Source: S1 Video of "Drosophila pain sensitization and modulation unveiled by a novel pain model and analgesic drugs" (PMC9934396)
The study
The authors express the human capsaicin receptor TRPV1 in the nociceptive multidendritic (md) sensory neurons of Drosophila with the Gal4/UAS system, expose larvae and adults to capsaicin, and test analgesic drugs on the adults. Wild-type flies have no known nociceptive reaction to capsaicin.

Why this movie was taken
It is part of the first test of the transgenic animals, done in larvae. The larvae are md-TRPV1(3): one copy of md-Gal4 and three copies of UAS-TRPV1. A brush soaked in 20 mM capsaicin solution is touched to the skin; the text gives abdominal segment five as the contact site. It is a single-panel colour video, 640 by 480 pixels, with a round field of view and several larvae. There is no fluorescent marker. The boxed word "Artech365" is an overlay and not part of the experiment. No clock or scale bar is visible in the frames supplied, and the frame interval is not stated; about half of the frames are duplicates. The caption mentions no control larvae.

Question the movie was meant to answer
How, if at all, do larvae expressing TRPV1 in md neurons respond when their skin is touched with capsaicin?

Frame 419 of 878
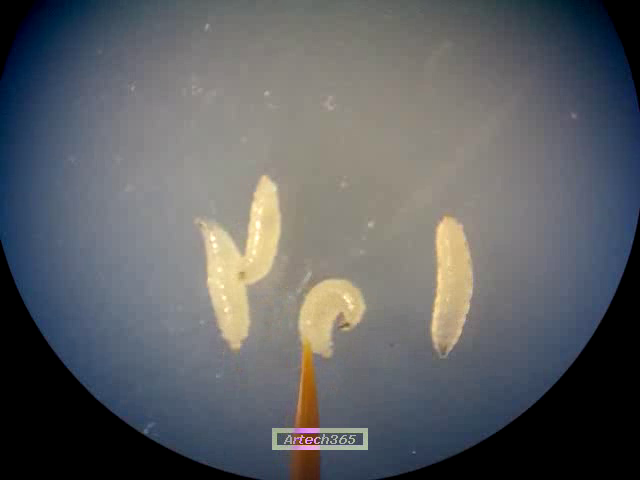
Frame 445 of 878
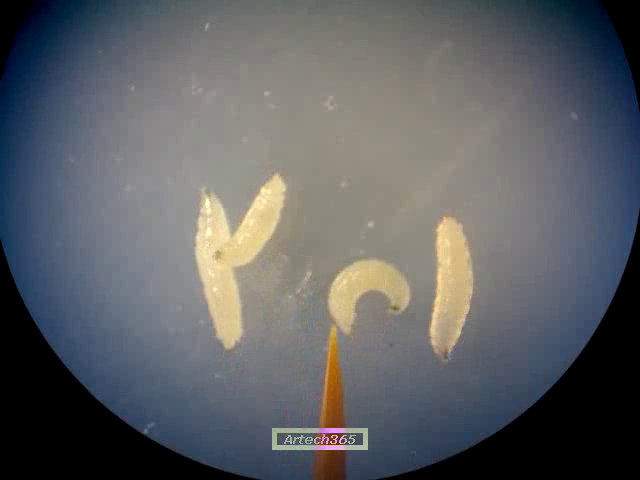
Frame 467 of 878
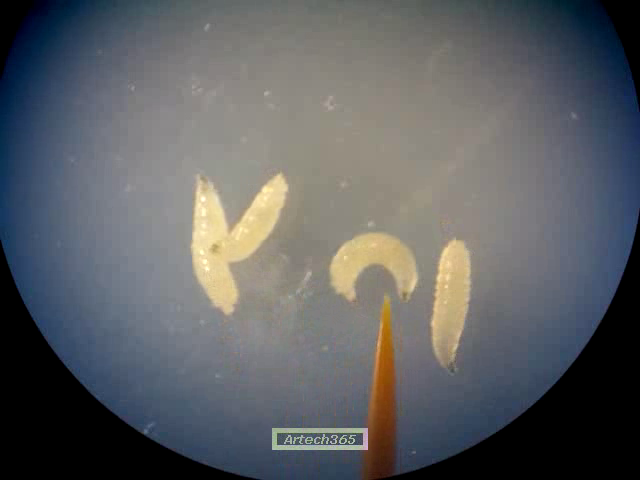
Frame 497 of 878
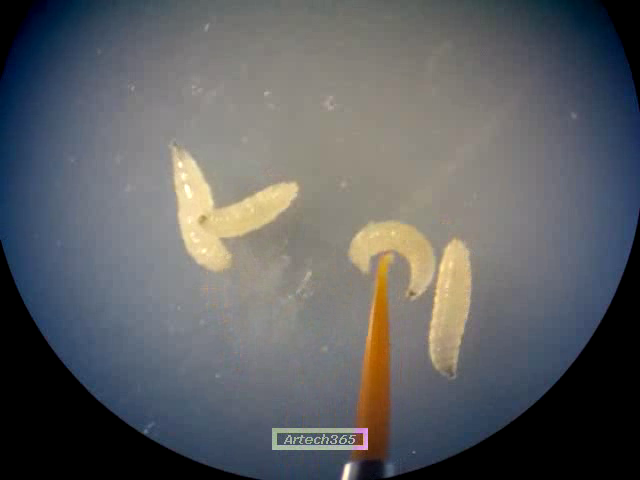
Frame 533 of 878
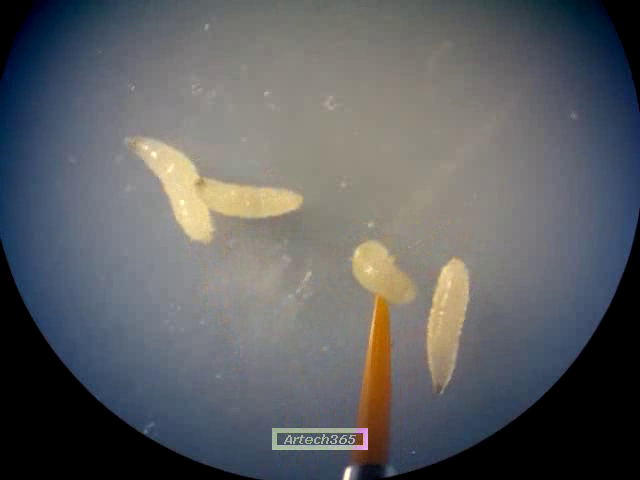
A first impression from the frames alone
Some curls and half-turns may be self-righting after the larva was tipped onto its back. Seen: the bend changes handedness as the C goes over. Traced head to tail, the body curves clockwise at 401, anticlockwise at 419-501, clockwise at 557 and 597-601, and anticlockwise at 626-676. The earlier notes read axial half-turns at 395-419, 559-563 and 575-597 (both probable), and 603-611, with one ordinary side switch near 511-533. Inference: if that count is right, the larva lay inverted after the first half-turn until 559-563, was inverted again at about 597-603, and was upright after 611. Straight crawling returns only in the later, even-count state. Established: inverted Drosophila larvae right themselves by bending and rotating. A brush that flips the animal could therefore trigger a righting program that resembles nociceptive curling. In canonical escape rolling the body turns within a bend that keeps its place, so a C that changes handedness as a unit fits this alternative better. The notes weigh nociception, touch and leverage, but not righting.

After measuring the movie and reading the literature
Larva's capsaicin curls flip; righting not shown
One fly larva prodded with a capsaicin-soaked brush makes deep C-shaped curls that several times become their mirror image, but the video never shows which way up it was at those moments, so an attempt to turn back onto its belly is neither shown nor needed to explain them.

The test the claim needs cannot be run on this movie. To call a curl self-righting, one must see the larva belly-up before it and back-up after it. The side could be read both before and after in 0 of 6 candidate flips.

What is seen is real but narrower. One larva, prodded with a capsaicin brush, bends into deep Cs whose handedness changes. In 11 of 11 traced frames the sign agrees with the first reader: clockwise at 405-411, anticlockwise at 421-501, clockwise at 557 and 601, anticlockwise at 625-671. Of six candidate flips, two are clear tippings of the whole C, at 411-419 and 575-595, and one is probable, at 559-563. Three (511-545, 603-611, 691-709) look like the bend changing side or cannot be classed.

The only readable dorsal marker, paired dark tail spots taken as posterior spiracles, shows the back up at 729-781. Earlier tails show no pair, in frames the claim calls upright and inverted alike.

Counting flips cannot fill the gap. A bend that passes to the other flank mirrors the picture without turning the larva; a true roll turns the larva without mirroring the picture. By the claim's own count, two deep Cs, at 395-411 and 613-671, were made right side up. The body straightens at 741-751, after the brush is clear at 709 and about 130 frames after the supposed last righting. Published righting is led by moderate head bends, while these bends involve both ends. Published rolling is a bend travelling around the body.

Some results go the other way. The back-up ending fits the claim's even number of half-turns if the larva started upright, and my reading of 603-611 as a side switch would break that parity. Two flips tip the C as a unit, and no complete roll is demonstrated. Another larva is already C-shaped at frames 1-61 without filmed contact, so capsaicin is not shown to be needed for a C.

The best reading, at about 0.65, is C-bending with incomplete rolling, shaped by a brush that touches or overlaps the larva in 12 of 16 sampled frames; it is also bent in all 3 frames with the brush clear. The cause is untested here. The paper calls the response rolling and reports unresponsive wild-type larvae; S1 Fig, which plots it, could not be opened. The other movie shows an adult. What remains new is a caution: a brush may sometimes turn a larva over and mix righting into a rolling score.

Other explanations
Shares are made roughly exclusive with the 0.65 above.

1. At least one flip is a righting manoeuvre after the brush inverted the larva (the claim), about 0.15. For: 2 clear unit tippings; dorsal is up at the end and fits an even count; brush inversion is an established way to evoke righting. Against: ventral side up is shown in 0 frames; by the claim's own count 2 curls occur while upright; straightening follows brush removal rather than frame 611. The published righting description is moderate head bending near 50 deg with little tail bending; my measure differs, so that comparison is qualitative.

2. Touch and leverage alone, with no part for capsaicin or righting, about 0.15. For: the brush touches or overlaps in 12 of 16 sampled frames and at the clear tippings; larva 1 makes a C at frames 1-61 with no filmed contact (its earlier handling is unknown). Against: bent in 3 of 3 sampled frames with the brush clear; larvae 1 and 2, approached or touched more briefly at 95-115 and 151-163, only bend mildly or stay still (2 larvae, contact not comparable); the paper reports wild-type larvae do not respond. Leverage as a contributor is part of the best explanation.

3. Projection or video fault, under 0.05: mouth hooks swap sides in repeated clear frames.

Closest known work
Nearest for the flips and bends: PMC13615696 (passages opened). Rolling is a bend that travels around the body circumference, often starting with a ventral flexion; 9 clockwise and 10 counterclockwise completed rolls, 1.6-1.7 s each. Same: nociceptor-driven C-bends and turning. Different: optogenetic, confined larvae, complete rolls; the passages read do not discuss a C that changes handedness, or righting.

Nearest for the claim: PMC13600696 (opened). Larvae placed dorsal side down, or rolled over with a paintbrush, right themselves; this needs anterior dorsal contact, is mainly head movement, is contrasted with rolling, and is delayed by md neuron inhibition. Different: deliberate inversion, no capsaicin.

PMC8496190 (opened): also rolls larvae over with a paintbrush to test righting.
PMC6790381 (opened): acid evokes rolling through md neurons; activation of md classes I-III gives halting, contraction, C-bend or slow rolling. Fits a broad md driver giving mixed C-bends. Different: acid, not TRPV1.
PMC5869015 (abstract only): noxious stimuli trigger bending then corkscrew rolling.

What is left as new: only an untested caution that a brush test could mix righting with rolling.

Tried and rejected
First segmentation jumped to a touching neighbour and was discarded. The seeded version still clips the larva or adds a neighbour in some frames (499-513, 601, 679-699), so it was used only for edge-on timing. Automatic brush-tip detection picked up other larvae and was not used; contact was scored by eye on regularly spaced frames instead. Pale transverse dashes as ventral denticle belts: they also occur around and after frames with dorsal up (741-801), so they are not a ventral marker. Spiracles: positive only from 729. Tracheae: not resolved. Searches on righting and rolling; on TRPV1 larvae and rolling muscles: 24, 29. S1 Fig by guessed name: refused.

